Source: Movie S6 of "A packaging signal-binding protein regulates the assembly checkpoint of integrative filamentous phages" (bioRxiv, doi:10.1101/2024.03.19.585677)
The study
The authors study how an integrative filamentous phage, ϕLf-UK, is assembled in its host bacterium, Xanthomonas campestris pv. campestris (strain Xcc-TcR). They focus on PSB15, a small phage-encoded protein, and on the packaging signal (PS), a DNA element of the phage genome.

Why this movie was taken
It is one of a set of live recordings comparing GFP-PSB15 variants. Bacteria carrying the pGII plasmid were infected for 30 min (multiplicity of infection 1) with phage encoding superfolder GFP fused to PSB15 with a Thr7Ala (T7A) substitution. This movie is probably the phage with the normal PS; its partner, Movie S7, would be the altered PS(-) version, but the file label does not confirm this. TIRF microscopy images only about 100 nm near the coverslip. The bright signal should be GFP; FM4-64 was used to label the inner membrane and mark the cell margin. The green strip at the right edge is not explained. Single panel, 1 frame per second; printed clock 00:01 to 00:30 (s). No scale bar is visible in the frames shown.

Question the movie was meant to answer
Where does GFP-PSB15-T7A signal appear, and how does it change over time?

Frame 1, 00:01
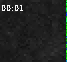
The system is a *Xanthomonas* cell infected by a filamentous phage, which normally leaves its host without lysis. In related filamentous phages, single-stranded phage DNA is made in the cytoplasm and coated with a binding protein. A hairpin packaging signal then guides it to an assembly machine in the inner membrane, where coat proteins replace the binding protein as the virion is extruded through the envelope. PSB15 probably acts at the targeting step, linking the PS to the membrane site. Fused to GFP, it reports where that link forms. TIRF favours protein at or just beneath the envelope facing the coverslip, so a stable membrane-bound complex should appear as a persistent spot, while freely diffusing protein would blur into faint haze. The T7A substitution tests whether threonine 7 is needed for PSB15 to reach the membrane, stay there or leave.

At 1 s, GFP-PSB15-T7A has formed no convincing focus near the coverslip: the field holds only weak, grainy signal, and its slightly brighter specks barely exceed the background. No FM4-64 margin is discernible, so I cannot place poles or sidewalls. The mutant may be diffuse, too scarce, or outside the TIRF layer; one frame cannot separate these, or exclude a brief binding event later.

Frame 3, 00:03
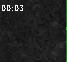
GFP-PSB15-T7A still builds no detectable membrane-associated complex between 1 and 3 s. The specks seen at 1 s fade or reshape from second to second without brightening. A few very dim patches recur in roughly the same areas, but they stay within the background grain, and compression can carry such patches between frames, so I would not call them bound protein.

This makes a bright complex held at the coverslip-facing membrane throughout these three seconds unlikely. It says less about brief visits: a molecule that docks and leaves well within a second would be smeared out or missed at one frame per second. If T7A weakens PSB15's hold on the membrane, this is what one would expect, but low expression, or assembly sites on a part of the envelope outside the TIRF layer, would look the same.

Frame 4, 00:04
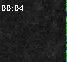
GFP-PSB15-T7A still forms no bright complex at the coverslip-facing membrane at 4 s. One dim patch persists from 3 s in nearly the same place and holds a slightly sharper speck. A few weakly bound molecules could look like this, but so could background, because the patch as a whole is no stronger than it was at 3 s and other parts of the field flicker by as much. The other faint patches from 3 s have faded or changed shape. The strip at the edge changes abruptly, but it lies outside the grainy image area and its meaning is unknown, so I do not count it as protein arriving.

A real assembly-site complex would probably brighten or stay put above the grain over the next few seconds, so this patch is worth following. For now, four seconds without a clear focus extends the earlier reading but still does not separate weak membrane binding from low expression or protein outside the TIRF layer.

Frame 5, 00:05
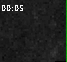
GFP-PSB15-T7A still has not gathered into a bright complex at the coverslip-facing membrane by 5 s, but weak signal strengthens in two areas that were already slightly bright at 4 s. The one followed from 3 s keeps a small patch at nearly the same place. The other is broader and hazier, and for now is the brightest part of the field. Elsewhere the specks have been replaced by new ones, as expected of background noise.

Both areas now deserve the interest I gave to a single patch at 4 s. Protein anchored at one assembly site should give a compact spot that stays put, so the first area fits a few held molecules, while the broad haze fits loosely associated or diffusing protein better, if either is GFP. Uneven background could look like both, and without a visible FM4-64 margin I cannot tell whether either area lies within a cell. The result therefore still argues only against a bright, stable complex in the TIRF layer, not against brief or sparse binding.

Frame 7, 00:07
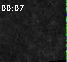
GFP-PSB15-T7A still does not build a bright complex at the coverslip-facing membrane between 5 and 7 s, but one of the two areas followed so far is now a better candidate. Its small patch keeps its place and its total signal through 6 and 7 s, although the grain gives it a smooth outline in one second and a speckled one in the next. The broader haze in the other area falls to less than half and breaks into scattered specks, which weakens the case for protein held there.

A compact signal that holds steady for three seconds at one place would fit a few molecules retained near a single envelope site better than repeated docking and release. That is a guess: the patch is only a few times the second-to-second scatter, and uneven background or a dim particle on the coverslip would also stay in place. Without a visible cell margin or a wild-type recording alongside, this signal cannot distinguish sparse binding from low expression.

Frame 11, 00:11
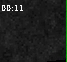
GFP-PSB15-T7A still does not build a bright complex at the coverslip-facing membrane between 7 and 11 s, but the weak candidate site persists. It keeps most of its signal in every one of these seconds, within about one-fifth of its strength at 7 s, and its centre hardly moves. With the grain averaged over 3-11 s it is a compact spot, close to the smallest size the microscope can show, and the most consistent local signal in the field. The other specks from 7 s do not persist.

A small fixed spot of this kind fits one or a few GFP molecules held at a site, and fits diffusing protein poorly. The gradual, shallow changes give no sign of docking and release steps, and no molecules gather there as they should at a site that is actively recruiting PSB15. A dim particle or fixed unevenness in the background would look the same. If T7A is expressed here, it is not building a large stable complex within the TIRF layer over these 11 s; sparse binding, low expression or a cell lying elsewhere remain possible.

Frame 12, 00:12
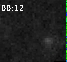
GFP-PSB15-T7A now probably gathers near the coverslip-facing membrane: between 11 and 12 s a soft patch rises clearly above the grain, at a spot no brighter than its surroundings one second earlier. The gain is local and larger than any earlier flicker, so it is a better candidate for bound protein than the weak fixed spot followed before. That spot lies well away from the new patch and drops to about half in the same second, so the new signal is not that spot growing brighter.

Superfolder GFP takes longer than a second to be made and mature, so this signal would come from existing protein, either docking at the membrane or carried into the TIRF layer, perhaps with phage DNA. Several molecules arriving together would explain the abrupt rise. The blurred edge and fainter tail on one side could mean the protein moves during the exposure, though compression may also soften them. If the signal is GFP, T7A can still reach the membrane region, which weakens my earlier explanations of very low expression or no cell here. Whether it stays will test its retention.

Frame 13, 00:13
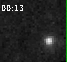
GFP-PSB15-T7A now forms a bright, compact focus near the coverslip-facing membrane. Between 12 and 13 s, the soft patch intensifies to far above the grain at almost the same place, confirming that the 12 s signal was the start of a real event. If this is GFP, the T7A change does not prevent PSB15 from reaching the membrane region, and very low expression no longer explains the earlier darkness.

So steep a rise at one point suggests many molecules arriving together, probably as a preformed cluster, perhaps on packaging-signal DNA. TIRF excitation falls off steeply with depth, so a complex moving the last 100-200 nm toward the envelope would look dim, then bright. Rapid recruitment of separate molecules to one site is also possible, as is a fluorescent particle landing from outside. The nearly fixed position fits capture at a site, but one bright second cannot show stable anchoring.

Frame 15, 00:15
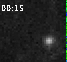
GFP-PSB15-T7A stays confined at the site where it appeared, so the cluster is held there for at least two seconds after reaching full brightness. The focus keeps its position from 13 to 15 s while its core dims, slightly by 14 s and more clearly by 15 s, and no second focus appears nearby. Freely diffusing single proteins would blur across a bacterium within this time, so the T7A protein is probably part of a larger complex or bound to a fixed site. Membrane capture fits, but a large DNA-protein complex wedged in crowded cytoplasm could also move too little to notice.

The partial loss suggests many molecules rather than one GFP, which would switch off in a single step. Some molecules may be leaving the complex, bleaching, or moving slightly deeper, where TIRF excitation is weaker. Two seconds of dimming cannot separate these, or show that T7A weakens retention.

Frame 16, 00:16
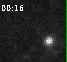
GFP-PSB15-T7A remains held at the same site, and its focus recovers between 15 and 16 s: the core brightens again without moving sideways, and still no second focus appears. Bleaching or steady departure of molecules cannot by themselves explain the dimming I described from 13 to 15 s, because neither would reverse within a second.

A cluster that stays in place but shifts slightly in depth fits well, since a few tens of nanometres toward the coverslip noticeably increases TIRF excitation. A complex tethered loosely to the membrane, or phage DNA carrying PSB15 and jostling beneath it, could move this way. Fresh T7A molecules could instead be replacing lost ones, and GFP blinking or small focus changes could also contribute. With one rebound and no steady reference signal, I cannot choose among these. The T7A protein has now kept a bright focus for about four seconds, so the substitution does not cause immediate release here, though slower loss remains possible.

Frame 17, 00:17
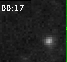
GFP-PSB15-T7A stays at its site but loses signal again between 16 and 17 s: the core falls well below its 16 s brightness, while the focus neither shifts sideways nor spreads. If the cluster had broken up and its protein had slid along the membrane, the spot should have widened or gained a dim neighbour, and neither is seen. Protein released into the cytoplasm would simply vanish from the TIRF layer, so some loss by that route is possible.

A fall, a rebound and another fall at one fixed point suggest a fluctuating signal more than steady unloading. A complex held in place but moving slightly in depth still fits, as does exchange of T7A molecules at the site, with bleaching perhaps adding a slow decline. After about five seconds, the site still holds the T7A protein. Whether this loss reverses, as the last one did, will help separate fluctuation from weakening retention.

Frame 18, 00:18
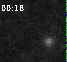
GFP-PSB15-T7A keeps losing signal at its site for a second consecutive second. The focus drops by more than a quarter between 17 and 18 s and now has less than half of its 16 s signal, a deeper dip than the one from 13 to 15 s. Its centre stays nearly put and no second spot appears, so what remains of the cluster is still held, about six seconds after arrival. Core and surround fade almost in proportion, so the cluster is not visibly loosening or spreading.

The earlier dip also lasted two seconds before it reversed, so this one may still be part of the fluctuation I favoured at 17 s; its depth makes a net loss possible as well. T7A molecules may be leaving for the cytoplasm, where they would quickly disperse out of view, or the whole complex may be sinking: with a TIRF layer of about 100 nm, a retreat of some 75 nm would halve the signal. Focus drift would look similar, and bleaching may add to the decline, so weak retention by T7A is plausible but unproven.

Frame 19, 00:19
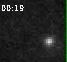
GFP-PSB15-T7A regains most of its signal at the same site: between 18 and 19 s the focus brightens sharply to about four-fifths of its 16 s level, with little sideways shift and no second focus. The two-second decline was therefore not mainly a net loss. Protein that had bleached, or dispersed into the cytoplasm, would not come back to one point within a second.

The T7A cluster has now dimmed and recovered twice, which favours a held complex whose signal fluctuates. It probably moves in depth within the TIRF layer, as phage DNA carrying PSB15 might if loosely tethered beneath the membrane. Rapid rebinding of T7A molecules to a persistent site could do the same, and focus drift or blinking is not excluded. About seven seconds after arrival, T7A shows no clear failure of retention here, though without the wild-type protein alongside, a modest weakening would go unnoticed.

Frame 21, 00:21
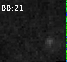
GFP-PSB15-T7A abruptly loses most of its signal at the site where it had been held for about eight seconds. The focus dims only slightly from 19 to 20 s, then loses nearly three-quarters of its signal by 21 s. What remains is a soft patch, still clearly above the grain and about as bright as the one at 12 s, in nearly the same place. This is the deepest drop since arrival, and no displaced spot appears nearby, so sliding along the membrane is unlikely.

Gradual bleaching fits poorly, because it should not remove most of a many-molecule cluster within a second after so little net loss. The cluster may have detached and moved inward: retreat by roughly 130 nm would give a loss of this size, reversing the dim-to-bright arrival at 12-13 s. Alternatively, T7A molecules may have been released together and dispersed, or focus may have shifted. My 19 s view that retention showed no clear failure is now weaker, but two earlier drops recovered, so release is not yet established.

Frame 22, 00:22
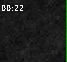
GFP-PSB15-T7A has now left the site, or at least its TIRF layer: the soft patch remaining at 21 s falls into the background grain by 22 s, and no displaced spot appears nearby. Unlike the two earlier dips, when a focus always remained, this loss is complete, so departure is now more likely than another fluctuation.

The protein stayed detectable for about ten seconds, with both its appearance (11-13 s) and its loss (20-22 s) taking about two seconds. That near symmetry fits a cluster, perhaps on phage DNA, that approaches the envelope, is held for a while, then withdraws into the cytoplasm. T7A molecules dispersing from a site that stays put would look the same, and a focus shift or a particle detaching from the coverslip is not excluded. If this is PSB15 at the membrane, T7A permits a transient visit, but without the wild-type dwell time I cannot call it shortened or prolonged.

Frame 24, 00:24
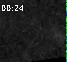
GFP-PSB15-T7A does not return to its site between 22 and 24 s: no focus re-forms anywhere in the field. The two earlier dips rebounded while a spot was still visible, so at least two dark seconds support a real departure from the TIRF layer over another brief fluctuation. At 24 s a broad, faint haze appears between one and two spot-widths from the former site. It stands clear of the grain, so it may be GFP that is deeper, spreading or moving during the exposure, but it does not condense into a focus.

An empty wedge, tilted about 8 degrees, opens along the image margin between 23 and 24 s, larger than the sliver seen there from about 5 to 12 s. The frames were probably rotated or shifted to correct for movement. If the bacterium itself rocked, its envelope could have lifted slightly from the coverslip, taking a still-attached complex out of view. That weakens my 22 s preference for withdrawal into the cytoplasm: the T7A protein has left the imaged layer, but not necessarily the membrane.

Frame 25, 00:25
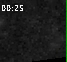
GFP-PSB15-T7A still has no focus at the coverslip-facing membrane between 24 and 25 s, at the former site or elsewhere. The broad haze seen at 24 s fades where it was strongest, and a weaker patch is left about one spot-width from the former site. Another faint patch now shows at the opposite edge of the field; it is cut off by the edge and could belong to a neighbouring cell. Neither is compact or bright enough to count as returning protein, though the patch near the former site is worth following.

At least three seconds without a focus now exceed either earlier dip, which further supports a real departure from the TIRF layer. A haze that changes place within a second fits mobile or out-of-focus protein better than a complex fixed at one site, if it is GFP. The empty wedge at the margin has hardly changed, which says how the frame was placed but not whether the cell is level. Withdrawal inward, dispersal of T7A molecules and a tilted cell with the complex still attached all remain possible.

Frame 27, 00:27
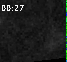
GFP-PSB15-T7A probably re-enters the TIRF layer briefly between 25 and 27 s, but it does not hold a focus. Where a weak patch lay at 25 s, signal doubles by 26 s into a soft, broad patch clearly above the grain, about four-fifths as strong as the one at 12 s. By 27 s it has lost more than half of that signal there and spread into a dim, elongated haze. Uneven background should not rise and fall like this within two seconds, so protein is the better reading.

A complex lying deeper, near the limit of TIRF excitation, or a group of mobile molecules would fit the blurred outline. Capture like that at 13 s should instead give a compact, brightening spot, so this looks like an approach without stable docking. The patch lies about one spot-width from the former site, so it may be a neighbouring site or the earlier cluster displaced. The first departure, complete by 22 s, therefore stands, but neither weaker retention by T7A nor a tilted cell can be singled out.

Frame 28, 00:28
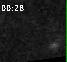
GFP-PSB15-T7A probably gathers near the coverslip-facing membrane again: between 27 and 28 s, a soft, slightly elongated patch rises clearly above the grain where only dim haze lay a second earlier. Its centre matches the brief patch at 26 s, which strengthens that candidate: signal has now come, thinned and come back at one place, more strongly the second time.

The patch resembles the blurred signal at 12 s, which came just before the compact focus. A T7A cluster, perhaps on phage DNA, may therefore be approaching the envelope from deeper in the cell, with the patch at 26 s and the haze at 27 s marking its position near the limit of TIRF excitation. Its width could also reflect movement during the exposure or several molecules not yet tightly gathered.

The empty margin has stayed much the same since 24 s, so large sideways cell movement is unlikely to explain the new rise, though a tilt that brings a still-attached complex back into view would not show there. Only a compact, lasting focus would support renewed capture.

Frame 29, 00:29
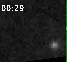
GFP-PSB15-T7A now re-forms a compact focus near the coverslip-facing membrane. From 28 to 29 s, the soft, elongated patch becomes rounder and roughly doubles its signal above background, with its centre barely moving. This confirms that the 28 s signal was the start of a second real event and supports my guess that the blur preceded a focus. The new focus lies about one spot-width from where the first was held, far more than the small jitter of either focus, so it is not simply the first site lighting up again in place.

The stepwise rise resembles the arrival at 11-13 s, though slower, as expected if a preformed cluster, perhaps on phage DNA, approaches through the steep TIRF field. If this is the first cluster returning, it has moved, and complete dispersal or bleaching of its protein by 22 s becomes unlikely; a different cluster, or T7A molecules gathering anew at a neighbouring site, could look the same. Imperfect correction of cell movement could add to the offset. The empty margin barely changes during this rise, so large sideways cell movement is unlikely, though tilt or focus change remains possible. T7A appears to permit repeated visits; one compact second does not yet show retention.

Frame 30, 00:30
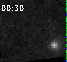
GFP-PSB15-T7A strengthens its second focus near the coverslip-facing membrane and stays confined there as the recording ends. From 29 to 30 s the core brightens by about a third while its centre barely moves and its width stays the same, so the signal has now risen for three seconds at nearly one point and reaches about two-thirds of the first focus at its brightest. T7A molecules could still be gathering, or one complex could be coming closer to the coverslip.

This rise is less abrupt than the jump at 12-13 s, so a cluster settling closer to the envelope and continued recruitment of T7A molecules both fit. The empty margin hardly changes, which again argues against sideways cell movement, though not tilt.

Over 30 s, a bright T7A focus appeared for about ten seconds, was lost for about six with one brief weak patch at 26 s, then formed again about one spot-width away. If this is PSB15, threonine 7 is not strictly required to reach the membrane region. Whether T7A shortens its stay needs the wild-type dwell time and many more events, and the second visit is cut off here.

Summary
In related filamentous phages, a packaging signal guides single-stranded phage DNA to an assembly machine in the inner membrane, where the virion is extruded without lysis. PSB15 probably helps link that DNA to the membrane, and T7A tests what threonine 7 contributes. From 1 to 11 s, GFP-PSB15-T7A formed no bright complex in the TIRF layer; a weak compact spot, less than a tenth as bright as the later focus, held one place from about 3 to 11 s and was lost by 13 s. Elsewhere, signal rose at 12 s and became a compact focus by 13 s, too quickly for new synthesis, so existing protein probably arrived as a cluster. The focus stayed at nearly one point, dimmed by about a fifth by 15 s and by half by 18 s, and recovered after each dip. It lost nearly three-quarters of its signal by 21 s and merged into background by 22 s. A brief soft patch at 26 s thinned by 27 s, then signal returned at the same place at 28 s and strengthened through 30 s, about one spot-width from the first focus. Depth movement, protein exchange and focus changes could each explain this pattern. Brief membrane capture fits, but neither DNA nor the cell margin is visible.

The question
The movie answers this partly. GFP-PSB15-T7A signal, if the bright spots are GFP, appears as one bright compact focus at a time near the coverslip, absent at 1 and 11 s, present at 17 s, absent at 24 s and present again at 30 s. It is intermittent: about ten seconds visible (12-21 s), a gap, then a return from 28 s, cut off by the end. T7A therefore does not abolish signal in the membrane-proximal layer. In the probable partner, Movie S7, a bright focus also lasts about ten seconds, while Movies S2 and S3 each keep a focus for about a minute and a half; the variants in S2 and S3 are not identified here, so the short stay cannot be assigned to T7A. The movie cannot place the foci at a pole or sidewall, prove membrane binding, or show whether T7A changes retention; that needs labelled wild-type recordings and many events.

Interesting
1. The focus twice dimmed and recovered in place. A loosely tethered complex may move in depth, or T7A molecules may exchange at a site. Foci in the sibling movies fluctuate too, so this is not clearly a T7A effect. I am confident of the fluctuation, not its cause. Faster TIRF at two penetration depths, with fixed beads, could separate depth movement from exchange.

2. The second focus lies about one spot-width from the first, far beyond the jitter of either. It could mark a neighbouring site or the same complex after moving. I am confident of the offset in the frames as shown, not that it is an offset within the cell: the empty margins change side and tilt, so the frames were probably realigned. In Movie S2 the focus stays pinned while the margins shift widely, so alignment could have used the spot or the cell, and a spot's apparent immobility is weak evidence of anchoring. Unaligned frames with a visible FM4-64 outline and an assembly-protein marker would test this.

3. Both bright foci began as soft patches before becoming compact. T7A may arrive preassembled, perhaps on phage DNA, or gather locally. Confidence is moderate for the sequence, low for the mechanism. Two-colour imaging of phage DNA and PSB15, plus the PS(-) phage, would test it.

